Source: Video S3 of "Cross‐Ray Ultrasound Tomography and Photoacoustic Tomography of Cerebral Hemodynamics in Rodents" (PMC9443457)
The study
The authors build an ultrasound method (CRUST) that sends sound from a virtual point source and detects it with a full ring of transducers, combine it with photoacoustic imaging, and test it on flow phantoms and the mouse brain.

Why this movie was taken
It maps cerebral blood flow velocity in a lightly anaesthetised (0.6% isoflurane) 7-week-old male C57 mouse, with scalp and skull removed, while the hindlimbs are electrically stimulated one at a time. Top left: absolute velocity (0.5 to 4.2 mm/s). Top middle: change in absolute velocity (-0.05 to 0.15 mm/s). Top right: change in velocity vectors (0 to 0.15 mm/s). The grey background shows the vessels (probably power Doppler). Bottom: average velocity in vessels within two areas selected from a separate functional map, blue and green, each with its own axis. Dotted boxes with a mouse icon mark the two 20 s stimulation periods, starting at about 10 s and 65 s. The printed clock runs from 0 to 109 s. No scale bar; the field is about 7 mm across.

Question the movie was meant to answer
Does blood flow velocity in the brain vessels change during stimulation of each hindlimb, and if so where and when?

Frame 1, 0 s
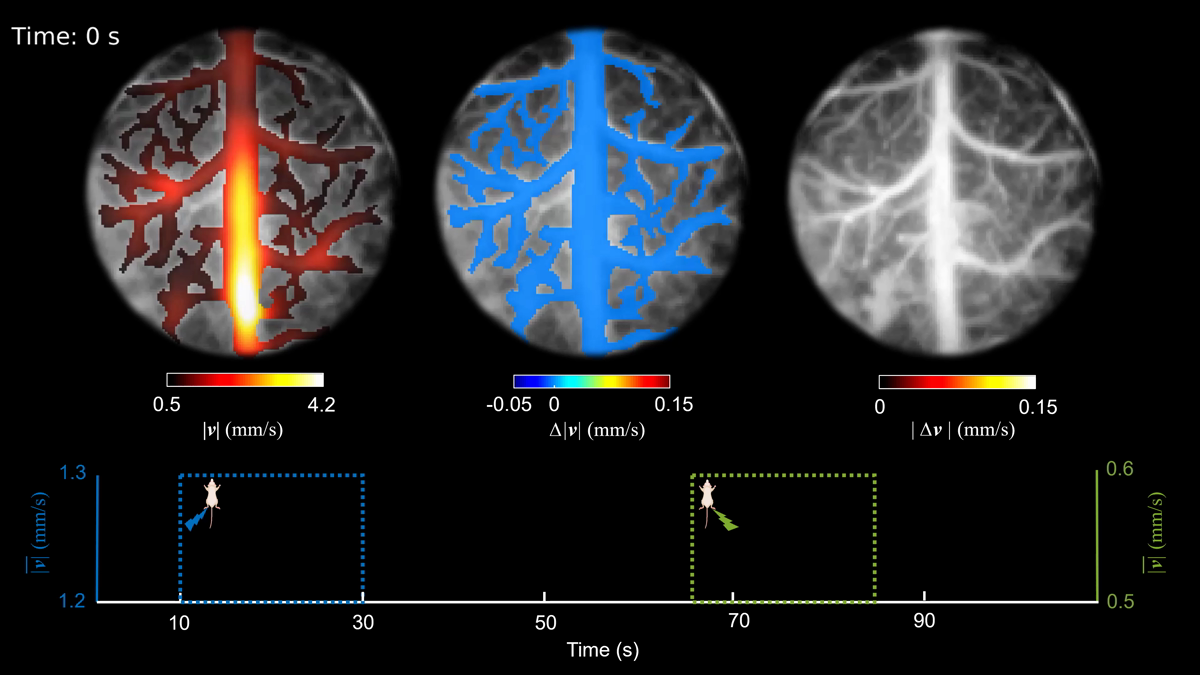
The blood vessels over the dorsal cortex of a lightly anaesthetised mouse are at rest, about 10 s before any stimulus. The wide midline trunk is almost certainly the superior sagittal sinus, and the branches joining it from both hemispheres are mostly cortical veins. Blood in the sinus speeds up along most of its length, from slow at one end to about 4 mm/s near the other, while most branches flow close to 0.5-1.5 mm/s and one venous junction nears 2 mm/s. That gradient fits a collecting vessel gaining blood from each tributary, and suggests that the fast end is posterior. The slow end need not feed it: in mice the rostral sinus also runs forward to the rostral rhinal veins (PMC10944460).

The experiment probes neurovascular coupling. In other work, hindlimb input excites the opposite somatosensory cortex near the midline; active neurons and their neighbours release dilators such as nitric oxide, prostanoids and potassium, and arterioles relax within seconds. Veins widen little during brief stimuli, so the extra blood should pass through them mainly as higher velocity. In other mouse studies 1-2% isoflurane changes this response strongly, whereas 0.5-0.8%, given with other sedatives, seems to spare it (PMC4517464); 0.6% probably leaves it usable.

For now, velocity change is uniformly near zero in both hemispheres, no vector change appears over the vessels, and neither trace has begun. This frame is the baseline, so its flatness says nothing yet about stability.

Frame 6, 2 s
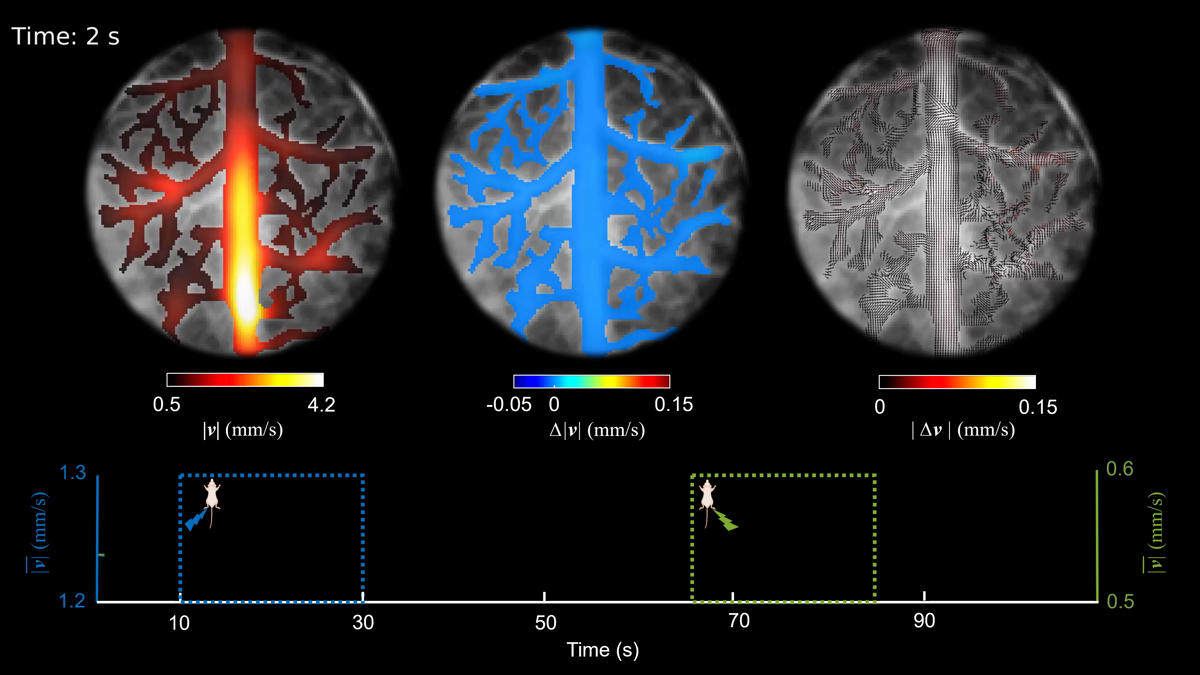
The cortical circulation is still at rest, eight seconds before the first hindlimb stimulus, and this interval gives the first look at how much flow drifts on its own. The sinus and its tributaries keep the same velocity pattern, and nearly all vessels stay close to zero change. Only the lateral stretch of one large cortical vein, the more anterior one in its hemisphere, runs faster, and by less than 0.01 mm/s.

With no stimulus on, this cannot be an evoked response. It could be spontaneous vasomotion, in which arteriolar muscle slowly changes tone and alters the blood reaching the vein, or simply measurement noise. Noise probably dominates in the finest vessels, where the newly drawn change vectors are near zero and point in inconsistent directions.

The plotted averages have just begun; the visible mark reads about 0.54 mm/s for the second area, and the first area's value cannot be separated from it.

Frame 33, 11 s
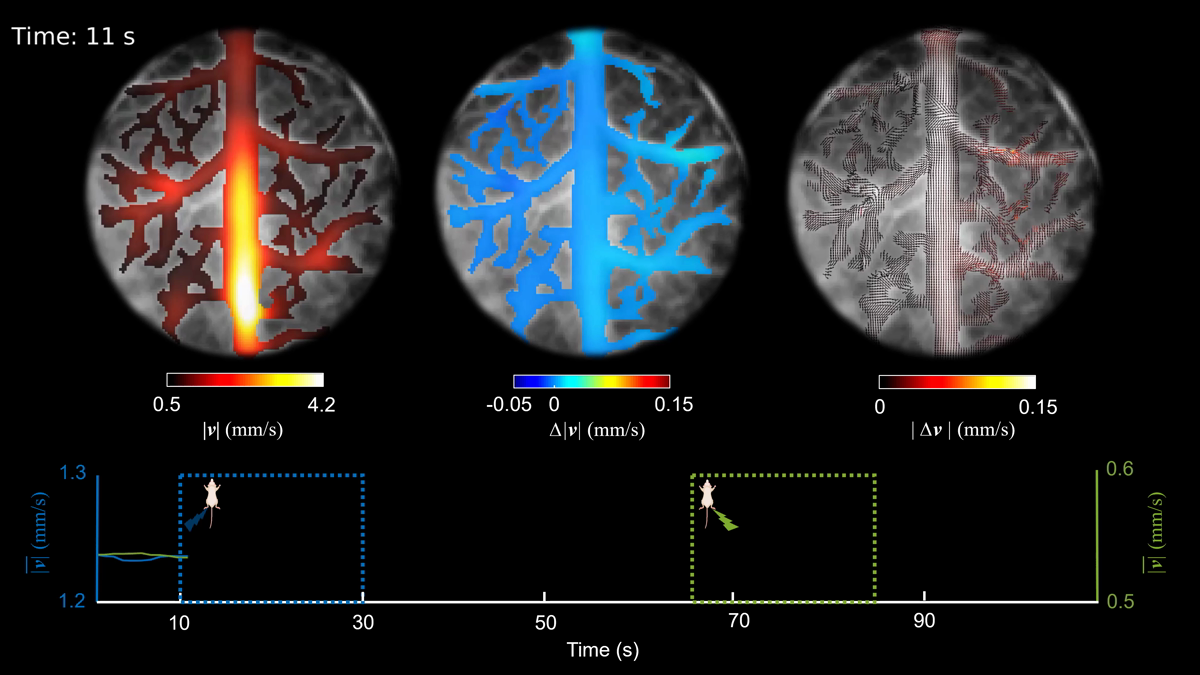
The vessels of one hemisphere have begun to carry slightly faster blood, but most of this build-up came before the stimulus, which has been on for only about a second. Velocity there is up by roughly 0.01-0.02 mm/s, strongest in the large vein already drifting at 2 s and now including the more posterior tributary; the other hemisphere stays near baseline. If the maps share the mouse icon's orientation, this is the hemisphere opposite the stimulated hindlimb.

The change vectors in that hemisphere, scattered at first, had lined up along the vessels by about 8 s. A shared real speed-up explains this better than noise, so spontaneous drift in arteriolar tone is more likely there than I suggested. An early evoked component could be adding to it, since mouse cortical flow can respond within about a second, and any temporal averaging would blur the onset.

Both area averages remain close to their starting values, about 1.235 and 0.535 mm/s, after a small dip and recovery in the first. No clear evoked response is established yet.

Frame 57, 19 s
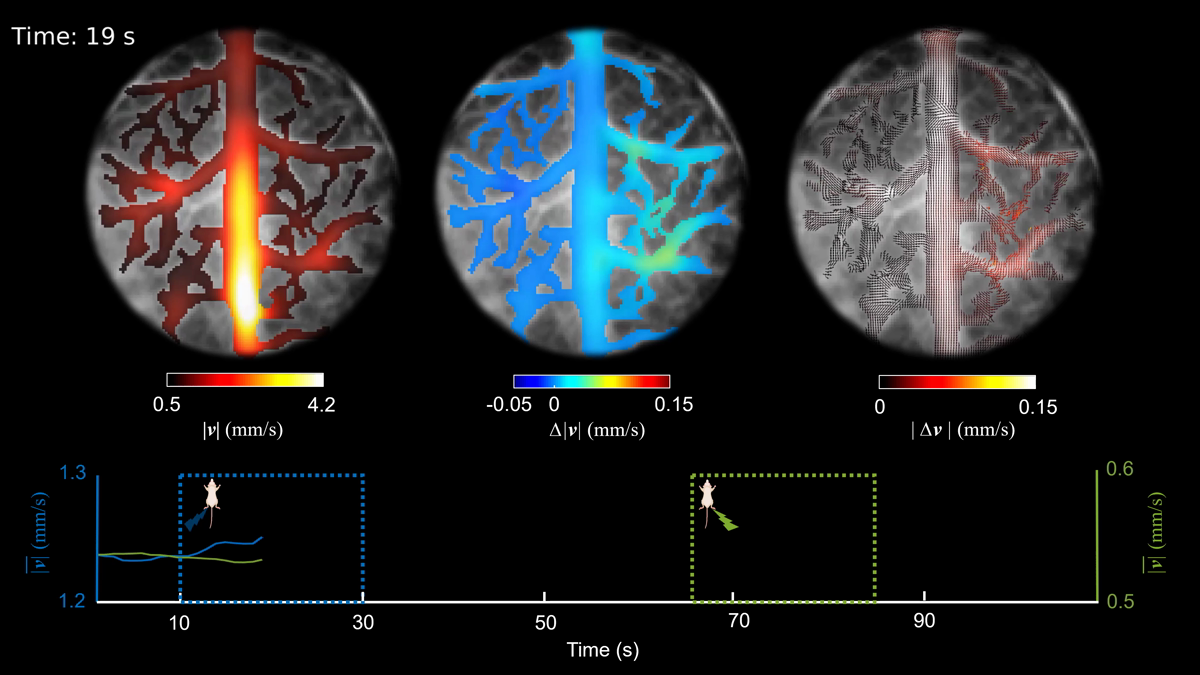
The hemisphere presumed opposite the stimulated hindlimb now shows a likely evoked hyperaemia, nine seconds into the stimulus. The first area's average velocity rises from about 1.235 to 1.245 mm/s within roughly five seconds, pauses, then reaches about 1.25, several times its pre-stimulus wobble. The posterior tributary leads, gaining around 0.05 mm/s; small vessels between the two large veins and the medial part of the anterior one follow. This focus differs from the lateral stretch that drifted before stimulation, so drift alone is now less likely, though it may still contribute.

Arterioles in the activated cortex have probably relaxed, and the large veins are carrying the extra outflow as faster blood, with change vectors along their length. The sinus changes little, as expected if local outflow mixes with blood from unstimulated tissue.

The opposite hemisphere stays near or slightly below baseline. The second area's average slips by less than 1%, too little to separate interhemispheric vasoconstriction from drift.

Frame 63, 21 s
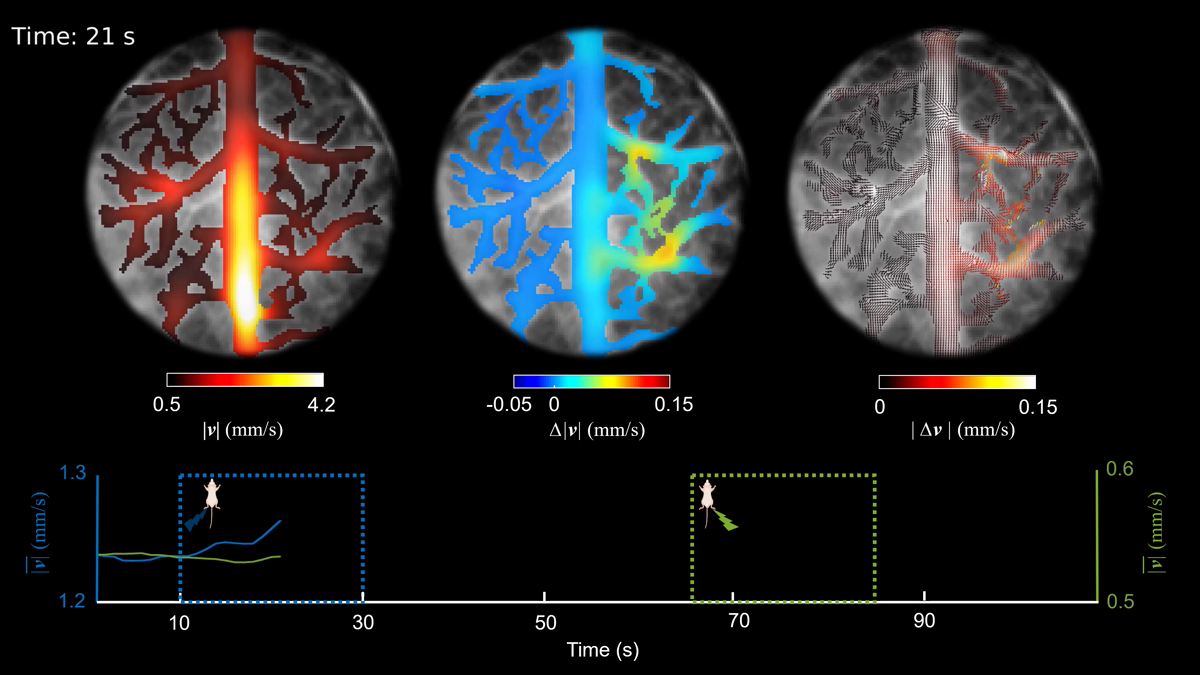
The evoked hyperaemia enters a second, steeper phase halfway through the stimulus. The first area's average climbs from about 1.253 to 1.265 mm/s in two seconds, over 2% above baseline. The posterior tributary still leads, its bend brightening first, and the medial branch point of the anterior vein follows within about a second; both now gain around 0.07-0.09 mm/s, with the small vessels linking them also faster.

Two veins accelerating around the same patch suggests that they share drainage of one activated territory, probably hindlimb cortex. The two-step rise may reflect a slower dilator component, to which astrocytes contribute in other work, or vasomotion riding on the response; the movie cannot distinguish them. The sinus now gains about 0.04 mm/s beside the posterior tributary's mouth and somewhat less next to the linking vessels, as expected where extra blood enters; that is only about 1% of its own fast flow.

The second area's average recovers to about 0.535 mm/s with stimulation still on, favouring drift over sustained interhemispheric vasoconstriction. The one-sided response also argues against general arousal or a blood-pressure rise.

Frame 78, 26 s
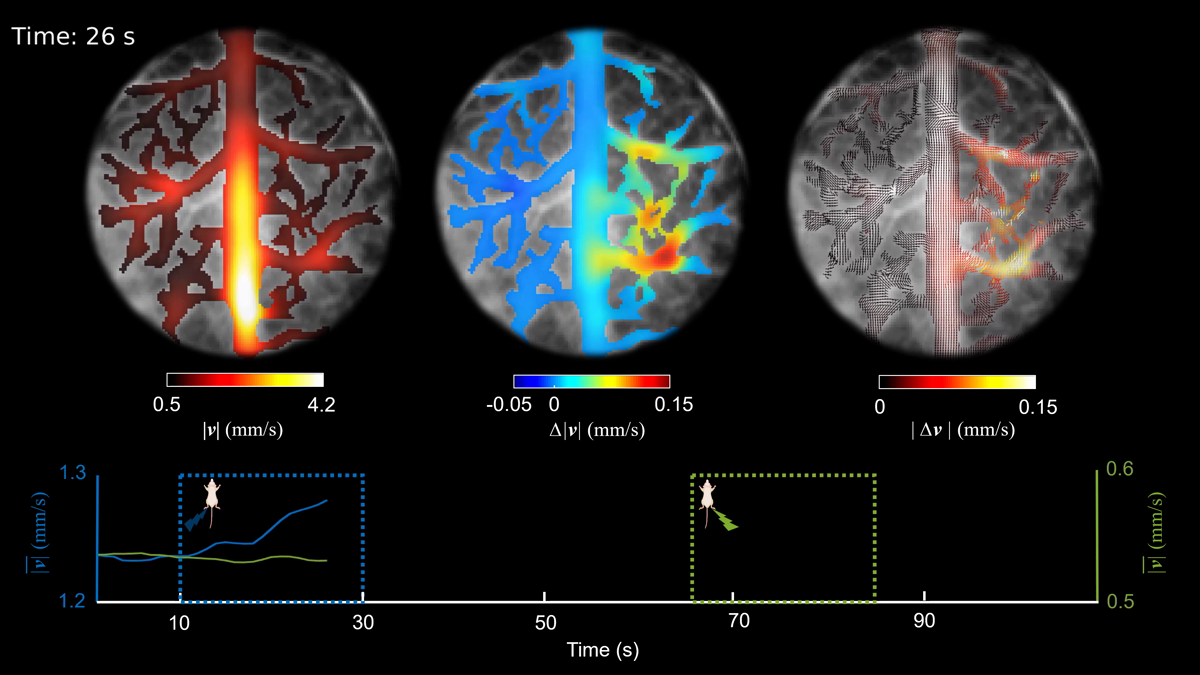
The evoked hyperaemia is still growing, more slowly but steadily, as it approaches the end of the stimulus. The first area's average rises from about 1.265 to 1.283 mm/s, nearly 4% above baseline; its pace roughly halves after about 22 s and then holds. Arteriolar dilation may be moving toward a balance between dilator signals and muscle tone, but no plateau is visible.

The response both strengthens and spreads. The posterior tributary's bend now gains about 0.12-0.14 mm/s and the small vessels beside it about 0.1 mm/s, while the length of vein gaining more than 0.05 mm/s in this hemisphere roughly doubles. The posterior tributary's far lateral ends stay near baseline, so the extra blood probably enters near the bend from the activated patch, not from farther upstream. The anterior vein holds near 0.09 mm/s, its speed-up spreading laterally. Faster flow now extends down the posterior tributary into the adjoining sinus, which gains about 0.06 mm/s at the tributary's mouth and about 0.04 mm/s beside the linking vessels.

The opposite hemisphere dips slightly, most visibly around its main venous junction, and the second area's average slips to about 0.532 mm/s. Drift remains as plausible as mild interhemispheric vasoconstriction.

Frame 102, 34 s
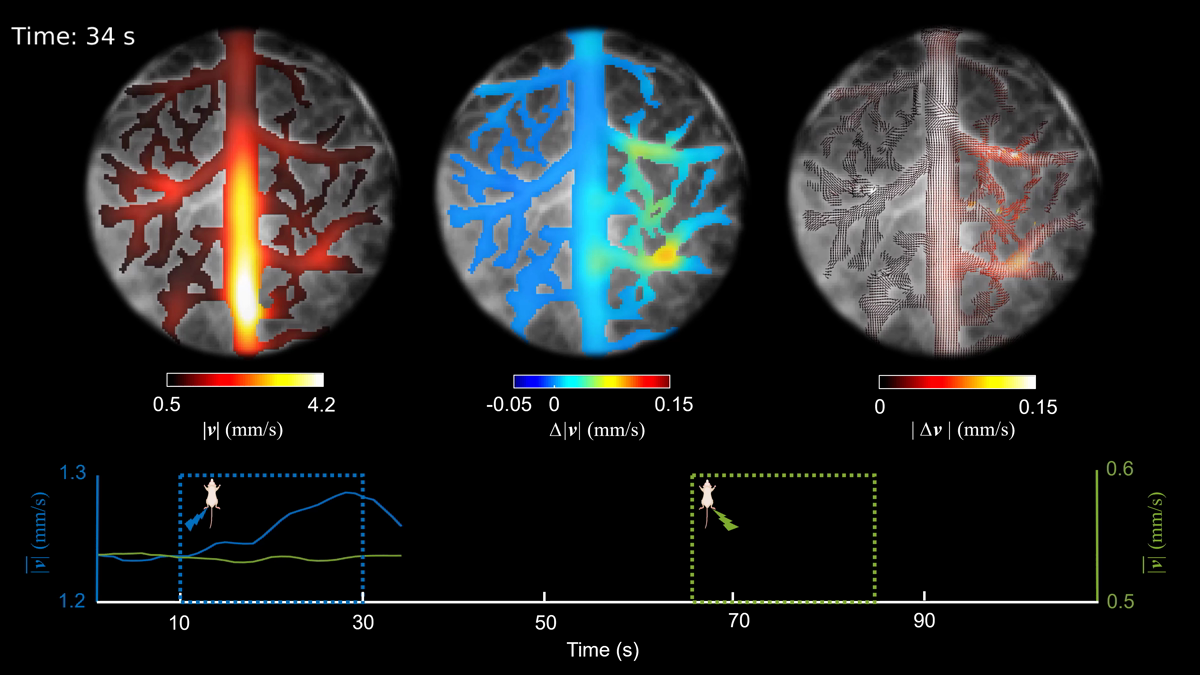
The evoked hyperaemia peaks and starts to reverse as the hindlimb stimulus ends at 30 s. The first area's average crests near 1.287 mm/s, about 4% above baseline, at about 28 s, eases slightly, then falls faster to about 1.257, losing roughly 60% of its gain. With sensory drive gone, dilator release probably falls and arteriolar muscle regains tone, so less blood reaches the veins. The crest just before offset could reflect neuronal adaptation, but temporal smoothing could also shift it.

The vessels do not recover in step. The small linking vessels and posterior bend weaken first, while the anterior vein stays near its maximum until about 32 s before dropping to around 0.055 mm/s. The bend remains the strongest focus, near 0.08 mm/s, and the sinus at this tributary's mouth still holds about 0.04 of its 0.06 mm/s gain, whereas the sinus beside the linking vessels has lost most of its own. Each stretch of sinus thus appears to follow the vessels that empty into it.

The second area's average returns to about 0.535 mm/s, starting before offset, which again favours drift over sustained interhemispheric vasoconstriction. The fall following stimulus offset strengthens the case that the one-sided rise was evoked.

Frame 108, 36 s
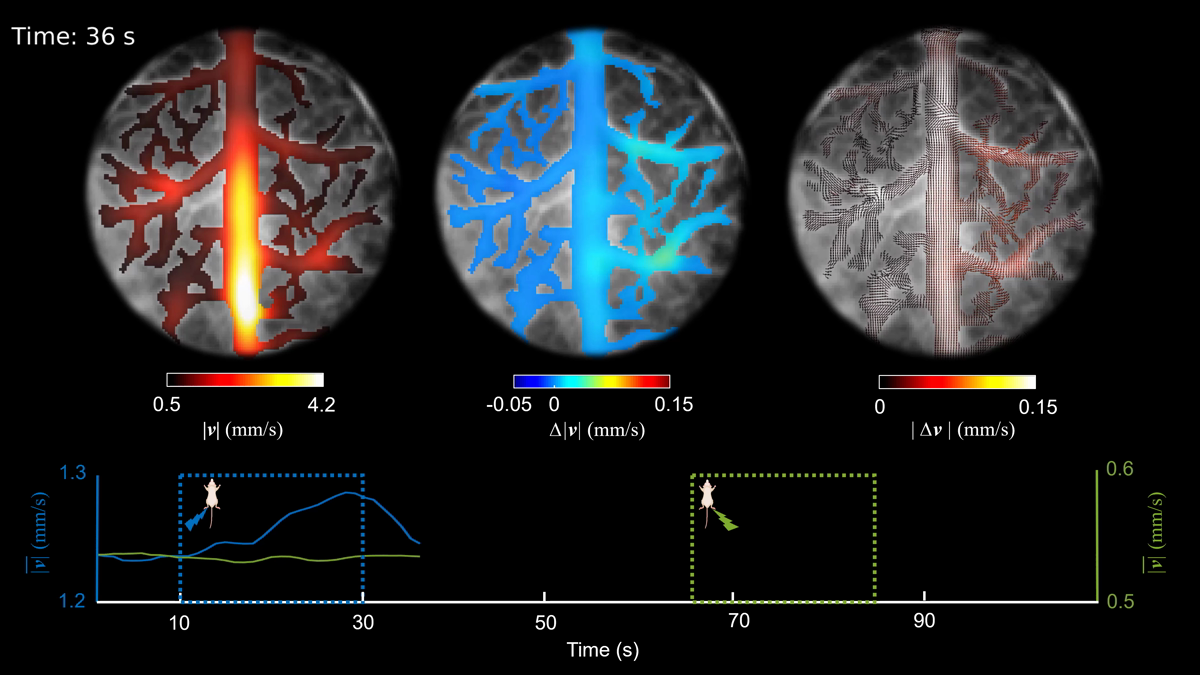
The evoked hyperaemia is now mostly gone six seconds after the stimulus ended. The first area's average falls from about 1.257 to 1.247 mm/s, leaving roughly a fifth of its peak gain, and most of the loss comes in the first of these two seconds. The fall is quicker than the 18-second build-up, which fits arteriolar muscle regaining tone promptly once dilator release stops, with little sign of a lingering dilator.

The posterior bend is last to recover: its gain drops from about 0.08 to about 0.04 mm/s, probably because it drains the most strongly activated tissue. The medial anterior vein sinks to around 0.02 mm/s and the small linking vessels to about 0.01, close to the drift seen before stimulation, so their remainder may no longer be evoked. The sinus keeps only about 0.02 mm/s.

The second area's average holds at about 0.535 mm/s, so recovery is as one-sided as the rise. No post-stimulus undershoot has appeared.

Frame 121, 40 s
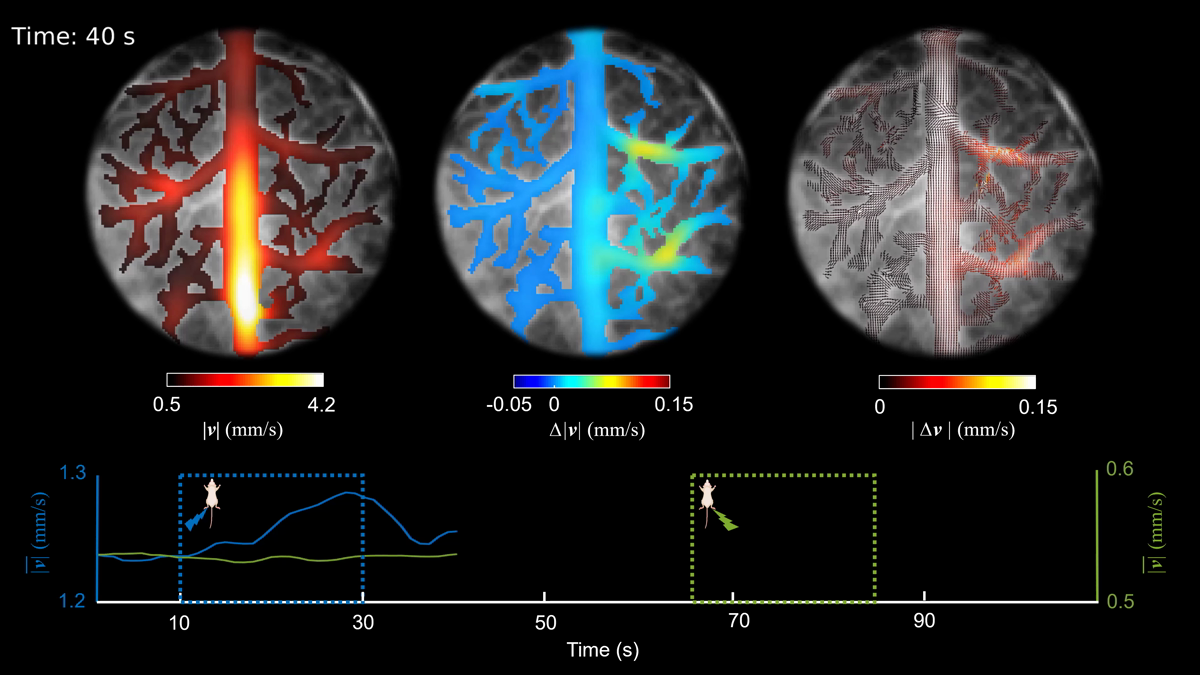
The hyperaemia partly rebounds after the stimulus, with no sensory drive to explain it. The first area's average bottoms near 1.246 mm/s at about 36 s, climbs to a crest of about 1.256 by 39-40 s, roughly 40% of its peak gain, and is just turning down. The medial anterior vein re-accelerates first, while the posterior bend is still easing; both then reach about 0.06-0.07 mm/s. The small linking vessels, which had been among the strongest responders, barely join, reaching only about 0.01 mm/s.

Because the same two large veins are involved, arterioles feeding part of the activated territory have probably relaxed again, though the quiet linking vessels show that this is not a simple replay of the evoked pattern. Vasomotion is a good candidate: the shoulder near 15 s, the crest near 28 s and this one are 11-13 s apart, close to the roughly 0.1 Hz rhythm known from other work (PMC12715225, in anaesthetised rats), though three points cannot establish a rhythm. Spontaneous neural activity is an alternative. The second area stays near 0.535 mm/s, arguing against a systemic pressure change.

My 36 s reading of prompt, nearly complete recovery was premature.

